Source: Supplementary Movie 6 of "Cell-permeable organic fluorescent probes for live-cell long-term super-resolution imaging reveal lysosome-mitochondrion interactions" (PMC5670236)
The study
The authors make cell-permeable fluorescent dyes for lysosomes, pair them with an existing dye, Atto 647N, for mitochondria, and use them to film both organelles in living human U2OS osteosarcoma cells by structured illumination microscopy (SIM), a super-resolution method with a resolution of about 90 nm here.

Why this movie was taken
It is part of a test of the dyes in mitophagy, the removal of damaged mitochondria through autophagosomes and lysosomes. Live cells stained with both dyes were kept in medium without serum for 4 h to induce mitophagy, then imaged. Green is Lysosome-565, which binds cysteine cathepsins in lysosomes (including autolysosomes); magenta is Atto 647N, which labels mitochondria. Where both signals overlap the image looks white. Single panel, a small region of a cell. Frames are 10 s apart, 49 frames, clock from 00:00 to 08:00 (min:s); each single-colour SIM frame took 270 ms. Scale bar 1 µm.

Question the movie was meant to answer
After serum starvation, how are the lysosomal and mitochondrial signals arranged relative to each other, and how do the labelled organelles behave over time?

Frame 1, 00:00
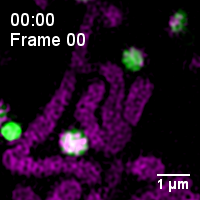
In this U2OS cell, the mitochondria form tubules that produce ATP and are constantly remodelled, while the lysosomes are acidic vesicles filled with proteases, including the cysteine cathepsins that Lysosome-565 binds. In mitophagy, an autophagosome encloses a damaged piece of mitochondrion and fuses with a lysosome, and the resulting autolysosome digests the cargo. Withdrawing serum removes growth-factor signalling, which in other cells sends TSC2 to lysosomes and lowers mTORC1 activity [PMC4754342], releasing autophagy. The movie asks whether mitochondrial material ends up inside cathepsin-positive compartments, and how these compartments then behave.

After 4 h of starvation, the lysosomes are already in different states. One, beside a mitochondrial bend, is very rich in cathepsin, which in the overlay hides an Atto 647N signal about as strong as that of the tubules. Another, about 0.8 µm across and nestled between tubules, holds Atto 647N more than twice as bright as the tubules throughout a cathepsin-filled lumen, as expected of an autolysosome with mitochondrial cargo. Two more, away from the tubules, show patchy, roughly tubule-level overlap, perhaps smaller or partly digested cargo. Most mitochondria remain long tubules, with a few short or rounded pieces, so any removal is selective rather than wholesale. Overlap alone cannot prove mitophagy: Atto 647N, a lipophilic cation, could also accumulate in lysosomes directly, although in this study's films not described as starved, isolated lysosomes carry almost none. One frame cannot show when the signal entered.

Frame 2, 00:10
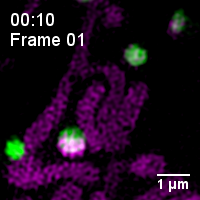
The lysosomes are moving and touching mitochondria without any visible transfer of material. The cathepsin-rich lysosome travelled about 0.6 µm along the bent mitochondrion and now lies against its bend, which has itself shifted and broadened. That is within the range of motor transport on microtubules, but the mitochondrion's own shift means they could also be drifting together. The lysosome's own Atto 647N signal can't be told apart from the bend's here; it was already at tubule level before this contact, so the contact isn't needed to explain it.

The cargo-filled autolysosome barely moved, yet its cathepsin signal now forms a cap on one side and its mitochondrial signal fills the other. The two signals are offset by about 0.15 µm as whole bodies, which a small movement between the two colour exposures would produce, so turning contents are only one possibility. The more evenly mixed lysosome moved only slightly and kept both signals. Nearby, the short mitochondrion swung against its neighbour; contact is clear, fusion is not.

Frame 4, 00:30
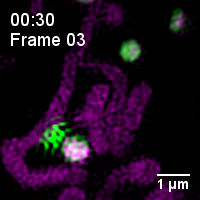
The cathepsin-rich lysosome is now being transported independently. It passed over or under the mitochondrial bend as the bend itself shifted the opposite way, and then covered about 0.9 µm in 10 s to reach the cargo-filled autolysosome. Shared drift can't explain that, so microtubule motors are the likely drive. Its splintered, fringed outline probably means it moved during the SIM exposure, so it isn't evidence of tubules or rupture. The same motion smears its Atto 647N signal, so nothing can be said here about gain or loss.

The two compartments now lie side by side, about 0.8 µm between centres, and remain distinct. Such contact could precede full or transient ("kiss-and-run") fusion, which would deliver fresh cathepsins to the cargo, but no exchange is visible yet. The autolysosome kept its cathepsin cap at 00:20, when its Atto 647N body lay about 0.2 µm toward the place the whole autolysosome occupies at 00:30. The cap therefore looks like movement between colour exposures. Now mitochondrial signal fills most of the autolysosome again.

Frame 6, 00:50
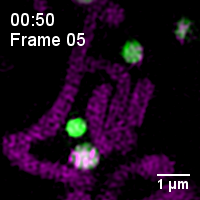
The lysosome slips round the autolysosome without fully merging, but it stays close. It travels about 0.9 µm within 10 s, yet the centres part only from about 0.8 to 1.0 µm; by 00:50 it has moved about 0.3 µm back, leaving a gap of roughly 0.3 µm. Such a burst and pause fits motor transport with brief detachment or tethering. Its outline is now smooth and round, confirming that the fringes came from motion. Kiss-and-run exchange remains possible but unproven.

At 00:40 a ring of Atto 647N signal juts from the lysosome on the side facing the autolysosome; at 00:50 the two signals coincide. The lysosome therefore carries Atto 647N with it, exposed by movement between the colours. It had similar signal before meeting the autolysosome, so this contact need not have supplied it; cargo from earlier mitophagy, direct dye uptake or bleed-through could.

The autolysosome's cathepsin cap at 00:40 gives way to interleaved cathepsin and mitochondrial patches, without clear loss of cargo. Nearby, the mitochondria now resolve as parallel tubules, supporting close packing over fusion along their length.

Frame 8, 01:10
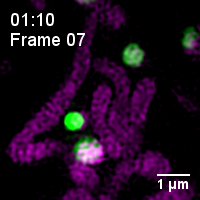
The lysosome and autolysosome come together again without fusing while the mitochondria reshape around them. Their centres close to about 0.8 µm at 01:00, leaving only about 0.1 µm between their edges, near the resolution limit; by 01:10 the gap is back to about 0.3 µm. Each moves only about 0.2 µm per 10 s, far less than the earlier burst, so a loose tether or confinement is likely.

The bent mitochondrion draws its lower arm toward its upper arm, and by 01:10 that arm fades beside the autolysosome. Fission is possible, and lysosomes are recruited to division sites in other cells [PMC8429648], but the arm may simply have left focus. The arched mitochondrion has also pulled clear of the long tubule: a contact, or perhaps a branch, has separated.

The autolysosome keeps dense Atto 647N signal, without clear loss, and regains a cathepsin cap. At 01:10 the Atto 647N of both compartments sits toward the same side, as movement between the colour exposures or a small colour misalignment would produce, so the cap isn't good evidence of turning cargo.

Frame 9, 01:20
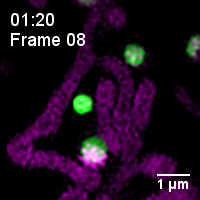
The lysosome is leaving the autolysosome unfused, travelling about 0.6 µm into the space between the long tubule and the short mitochondrion, so their centres part from about 1.0 to 1.4 µm. The autolysosome shifts less than 0.2 µm, so the lysosome has probably resumed motor transport rather than drifting with its surroundings. In live HeLa cells, most contacts between lysosomes likewise end in untethering rather than fusion [PMC9437119]; no tether is labelled here. The lysosome carries its Atto 647N away with it, with no sign of gain from the contact.

The bent mitochondrion swings its lower arm away from the upper one, and the arm now runs unbroken beneath the autolysosome. The fading at 01:10 was therefore probably a loss of focus, and fission there looks unlikely.

The autolysosome's cathepsin signal fills one half and the dense mitochondrial signal the other, offset by about 0.17 µm. The mitochondrial signal also splinters beyond the cathepsin edge. Both probably come from movement during and between exposures, so this isn't evidence of turning or escaping cargo.

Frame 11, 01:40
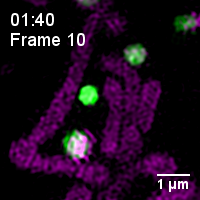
The autolysosome moves independently, carrying its mitochondrial cargo about 0.55 µm toward the mitochondrial bend over 20 s, mostly after 01:30, while the parallel mitochondria swing the other way. The cathepsin-rich lysosome only creeps about 0.3 µm beside the long tubule. The two remain unfused, and the autolysosome keeps its dense Atto 647N signal, so digestion is not visibly depleting it.

At 01:30 the outermost vesicle's two signals separate by about 0.5 µm, then overlap again at 01:40 in a new position. This fits fast travel between colour exposures better than cargo release. The lysosome's Atto 647N likewise stands off as a crescent at 01:30, on the side toward its 01:40 position, and then lies back within it. The autolysosome's offset also flips sides, so movement between exposures could produce most of the apparent turning of its cargo.

The outermost rod-like mitochondrion now shows a distinct free end, so it is probably separate rather than freshly divided.

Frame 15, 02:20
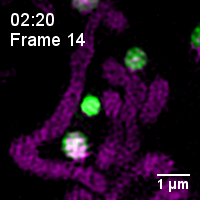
The short mitochondrion nearest the lysosome looks interrupted, probably because its middle has left the focal plane rather than because it has divided. It dims at mid-length from 01:50, and by 02:20 its rounded upper piece connects with the lower part only through faint, speckled signal. The neighbouring parallel mitochondria become dim and speckled at the same level, which points to a shared dip in depth. Fission can't be excluded from these frames. The lysosome lay a visible gap away when the dimming began, so nothing here shows that it triggered division; nor does this show the upper piece is destined for mitophagy.

The lysosome creeps about 0.3 µm between this piece and the long tubule, without engulfing either. The tubule seems broken beside it at 02:00, but is continuous by 02:10, so movement during exposure is likelier than fission and re-fusion.

The autolysosome now stays within roughly 0.15 µm and keeps its dense Atto 647N signal. Its stray fringes are gone by 02:00, again favouring motion over escaping cargo.

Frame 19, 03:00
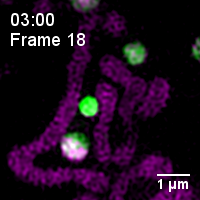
The short mitochondrion beside the lysosome is again one continuous tubule, which supports a dip out of focus over division. Its rounded upper piece is still isolated at 02:30, a thin neck links it to the lower part by 02:40, and the whole tubule is sharp by 03:00. Brief constriction, or fission followed by re-fusion, can't be fully excluded.

The mitochondria move more than the lysosomes do. The bend shifts about 0.3 µm away while the short mitochondrion swings in against the lysosome, leaving it wedged beside the long tubule. The lysosome and autolysosome each shift less than 0.1 µm overall, consistent with tethering or confinement. Neither fuses with the other, and contact brings no obvious Atto 647N gain to the lysosome.

The autolysosome keeps its dense mitochondrial signal. Its cathepsin patches give way to a cap facing the lysosome by 03:00, another offset of about 0.1 µm that movement between the colour exposures could produce.

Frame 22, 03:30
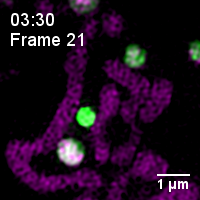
The cathepsin-rich lysosome moves again after a long pause, but still does not fuse. It stays wedged between the long tubule and the short mitochondrion until 03:20, then slides about 0.4 µm toward the autolysosome within 10 s. The autolysosome drifts only about 0.2 µm over the whole interval, in roughly the same direction, and a clear gap remains. The step could be motor-driven, or the shifting mitochondria could have released or pushed the lysosome.

The autolysosome's cathepsin cap shrinks to a thin edge as the two signals come to overlap across most of the lumen. At 03:10 Atto 647N signal spills past the cathepsin on the far side, then realigns, so colour-timing jitter explains this at least as well as rearranging cargo. The mitochondrial signal shows no clear loss.

The short mitochondrion thins at mid-length at 03:20 and looks continuous by 03:30. This second recovery further weakens the case for division, and the thinning preceded the lysosome's arrival beside it.

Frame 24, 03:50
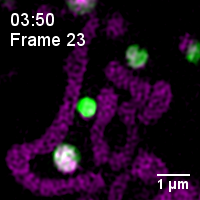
The cathepsin-rich lysosome reverses, moving about 0.5 µm away from the autolysosome by 03:40, then settling about 0.2 µm back by 03:50 between the long tubule and the short mitochondrion. Neither neighbour makes a matching shift, so motor transport is more likely than pushing. Back-and-forth steps fit opposing kinesin and dynein motors, which move lysosomes in other cells, though an elastic tether could also contribute. Its brief elongation at 03:40 is probably motion during exposure.

The autolysosome drifts about 0.2 µm the other way, widening the gap, and keeps its dense Atto 647N signal. The approach at 03:30 therefore ended without fusion. Its cathepsin cap enlarges at 03:40 and thins again, still not clear evidence of turning cargo.

At 03:50 the outermost vesicle's signals separate again, by roughly 0.3–0.4 µm, while the lysosome's own Atto 647N peeps out as a crescent on a different side. These differing offsets favour independent motion between colour exposures over cargo release. The short mitochondrion stays continuous despite its narrow waist, further weakening the case for division.

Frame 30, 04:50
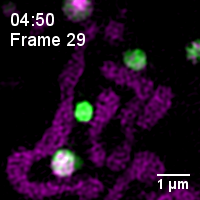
The cargo-filled autolysosome gains a dim lobe that contains cathepsin but almost no Atto 647N. The edge facing the short mitochondrion thickens at about 04:10, bulges by 04:30 and projects about 0.2 µm by 04:50. Because it stays on one side while the autolysosome barely moves, colour timing is an unlikely cause. The lobe could be an outgrowing bud or a small, dim lysosome docked there and coming into view. In other starved cells lysosomes re-form from autolysosomes after cargo is degraded [PMC6697732], yet this one is still densely loaded, which counts somewhat against budding. No neck or separation is visible.

At the far end of the long tubule, a larger compartment, about 0.9 µm across, has moved mostly into view. It holds a compact, off-centre Atto 647N core, roughly 0.4 µm wide and far brighter than the tubules, within weaker mixed signal: probably a discrete mitochondrial fragment inside a cathepsin-positive lumen. The core strengthens mainly as more of it enters the field, so this isn't evidence of fresh uptake.

The cathepsin-rich lysosome stays unfused and drifts less than 0.2 µm, much like the autolysosome. The long mitochondrion develops a narrow waist just above the lysosome by 04:40 but remains continuous.

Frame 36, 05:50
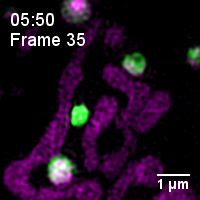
The cathepsin-only lobe stays attached to the autolysosome and neither pinches off nor keeps growing. It projects most at about 05:30, almost as a separate dim body, then lies nearly flush at 05:40 and is a small nub by 05:50. Six more frames on the same side make it a real structure, but its fluctuating size weakens my picture of an outgrowing bud; a small lysosome docked there and shifting in depth fits at least as well. The main body keeps its dense Atto 647N signal, so digestion still isn't visibly depleting the cargo.

The cathepsin-rich lysosome lengthens along the gap between its mitochondrial neighbours, from nearly round at 05:00 to about 1.25 times as long as wide from 05:20, probably squeezed or stretched in place since it hardly moves. The autolysosome (about 0.25 µm), this lysosome (about 0.15 µm) and the mitochondrial bend drift slowly in roughly the same direction, suggesting shared movement. The lysosome and autolysosome remain unfused.

The long tubule stays continuous beside the lysosome, so its earlier waist did not lead to visible fission. The short mitochondrion thins near its lower end around 05:20–05:30 but is continuous by 05:50, another reversible narrowing.

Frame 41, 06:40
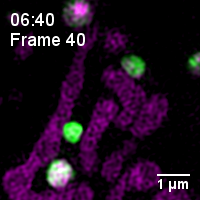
The cathepsin-rich lysosome slides back toward the autolysosome along the gap between the long tubule and the short mitochondrion, again without fusing. It holds nearly still until 06:10, then moves about 0.3 µm, 0.2 µm and less than 0.1 µm in successive frames. The autolysosome shifts only about 0.1 µm, so a short motor-driven run is likely. The lysosome is elongated even before this run, so motion blur can't fully explain its shape; its membrane is probably being deformed, perhaps by the flanking mitochondria, and it rounds up by 06:40. A small protrusion facing the autolysosome at 06:30 doesn't last.

The autolysosome's cathepsin-only lobe shrinks to an edge and returns as a nub without renewed outgrowth, which further weakens the budding idea. Its Atto 647N cargo stays dense.

The thin mitochondrial arc below the parallel mitochondria fades from about 06:20 and looks interrupted by 06:40. This could be fission, but earlier gaps closed again, and no lysosome touches it.

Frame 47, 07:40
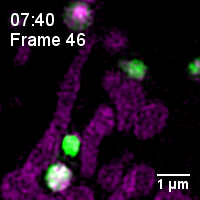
The cathepsin-rich lysosome keeps closing on the autolysosome but has not fused with it. It creeps less than 0.1 µm per frame until 07:30, then steps about 0.2 µm, leaving a gap of roughly 0.3 µm. The autolysosome and short mitochondrion shift less in the same direction, so shared drift probably adds to motor transport. A shallow dent facing the short mitochondrion lasts from 06:50 to about 07:10, suggesting a deformed membrane. At 07:40 the lysosome's Atto 647N is displaced back along its path, so it may already have been reversing between the two exposures.

The autolysosome's cathepsin-only lobe fades by about 07:20, with no separated body visible; retraction, docking with merger or loss of focus all remain possible. Its Atto 647N cargo stays dense.

The mixed-signal lysosome beside the parallel mitochondria becomes pointed at 07:30 and extends a dim, roughly 0.3 µm projection carrying both signals by 07:40. Its main body shrinks as the projection grows and its total cathepsin signal does not rise, so early tubulation or a bud is likelier than a second vesicle arriving. The interrupted mitochondrial arc now ends in a rounded piece, leaving fission or tilting possible.

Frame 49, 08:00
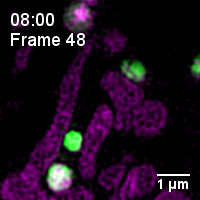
The cathepsin-rich lysosome turns back before fusing, so the movie ends with it and the cargo-filled autolysosome still separate. It retreats about 0.2 µm by 07:50, then nearly stops, while the autolysosome hardly moves. A brief motor reversal or elastic tether could explain this. Its Atto 647N crescent vanishes as it slows, consistent with displacement between exposures.

The autolysosome shows only a faint trace of its cathepsin-only nub. Its Atto 647N cargo stays dense, but its cathepsin signal has risen by about a quarter since 00:50, steadily, while the mixed lysosome's has not: perhaps gradual cathepsin delivery or dye binding, or a shift in depth.

The mixed-signal lysosome's projection brightens and, by 08:00, forms a rounded lobe partly separated from the main body. Its total cathepsin signal is unchanged, which favours this lysosome becoming bilobed or starting to divide over a vesicle docking; separation isn't complete.

Over eight minutes, the movie shows mitochondrial signal persisting within cathepsin-positive compartments among mostly intact mitochondria. This is consistent with mitophagy, but neither engulfment nor cargo depletion is visible, and direct dye uptake remains possible.

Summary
U2OS mitochondria form dynamic tubules, while lysosomes carry cathepsins that digest material delivered by autophagosomes. After 4 h without serum, different states were already present at 00:00: a cathepsin-rich lysosome with Atto 647N only at tubule level, and a roughly 0.8 µm probable autolysosome packed with Atto 647N. The lysosome crossed a mitochondrial bend, reached the autolysosome at 00:30, slipped round it, came within about 0.1 µm again at 01:00 and left by 01:20. It then stayed between two tubules, with short, reversing runs (03:30–03:50, 06:20–07:50) that probably reflect motor transport interrupted by tethering or confinement. It never visibly fused. The autolysosome kept dense mitochondrial signal to 08:00, while its cathepsin signal rose by about a quarter, and carried a fluctuating cathepsin-only lobe from about 04:10. Mitochondria bent, swung and shifted in depth. Apparent breaks in the short mitochondrion (02:00–02:30) and long tubule closed again, and the thin arc's interruption (06:40) stayed unresolved, so I saw no convincing fission. The autolysosome's colour offsets follow its next movement, so its apparent cargo turning is mostly movement between exposures.

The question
Partly. Mitochondrial signal lies inside every cathepsin-positive compartment that can be followed, but not equally: dense in the autolysosome, and only about as bright as the tubules in two outer vesicles and the cathepsin-rich lysosome, where strong cathepsin signal hides it in the overlay (00:00, 03:00, 08:00). A further compartment, only partly in view at first, holds a compact, roughly 0.4 µm Atto 647N core within weaker mixed signal at 04:50 and 08:00. Most mitochondria remain outside. The organelles touch, separate and move, with overlap persisting for eight minutes. This fits mitophagy, but the movie shows neither engulfment nor clear digestion, and has no unstarved control or autophagosome marker of its own. In the study's films not described as starved, isolated lysosomes carry almost no Atto 647N, which argues against routine dye uptake or bleed-through; starvation-dependent uptake remains possible.

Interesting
First, the cathepsin-rich lysosome meets the loaded autolysosome at 00:30 and 01:00 and nears it at 03:30 and 07:40 without merging. In HeLa cells most lysosome contacts also untether rather than fuse [PMC9437119]. I am confident there was no full merger, but not about kiss-and-run; the autolysosome's cathepsin gain is gradual, with no step after a contact. Labelling the two populations with different dextrans would test content exchange; perturbing HOPS or Fis1 would test tethering.

Second, the autolysosome's cathepsin-only lobe peaks around 04:50–05:30 and fades by 07:20. It could be a docked lysosome or a bud; I slightly favour docking, because the cargo is still undigested. By contrast, the mixed lysosome's lobe at 07:40–08:00 forms without any rise in total cathepsin signal, which favours budding or division. Volumetric imaging with LAMP1, plus clathrin or KIF5B perturbation for budding, could decide.

Third, the outermost rod-like mitochondrion (00:00) looks shorter by 03:00, rod-like again around 04:50–05:20 and rounded at 08:00. The reversal favours tilting end-on over depolarisation or light damage; my confidence is low. Volumetric imaging, a potential-sensitive dye and lower light doses, with fed controls, would separate these.

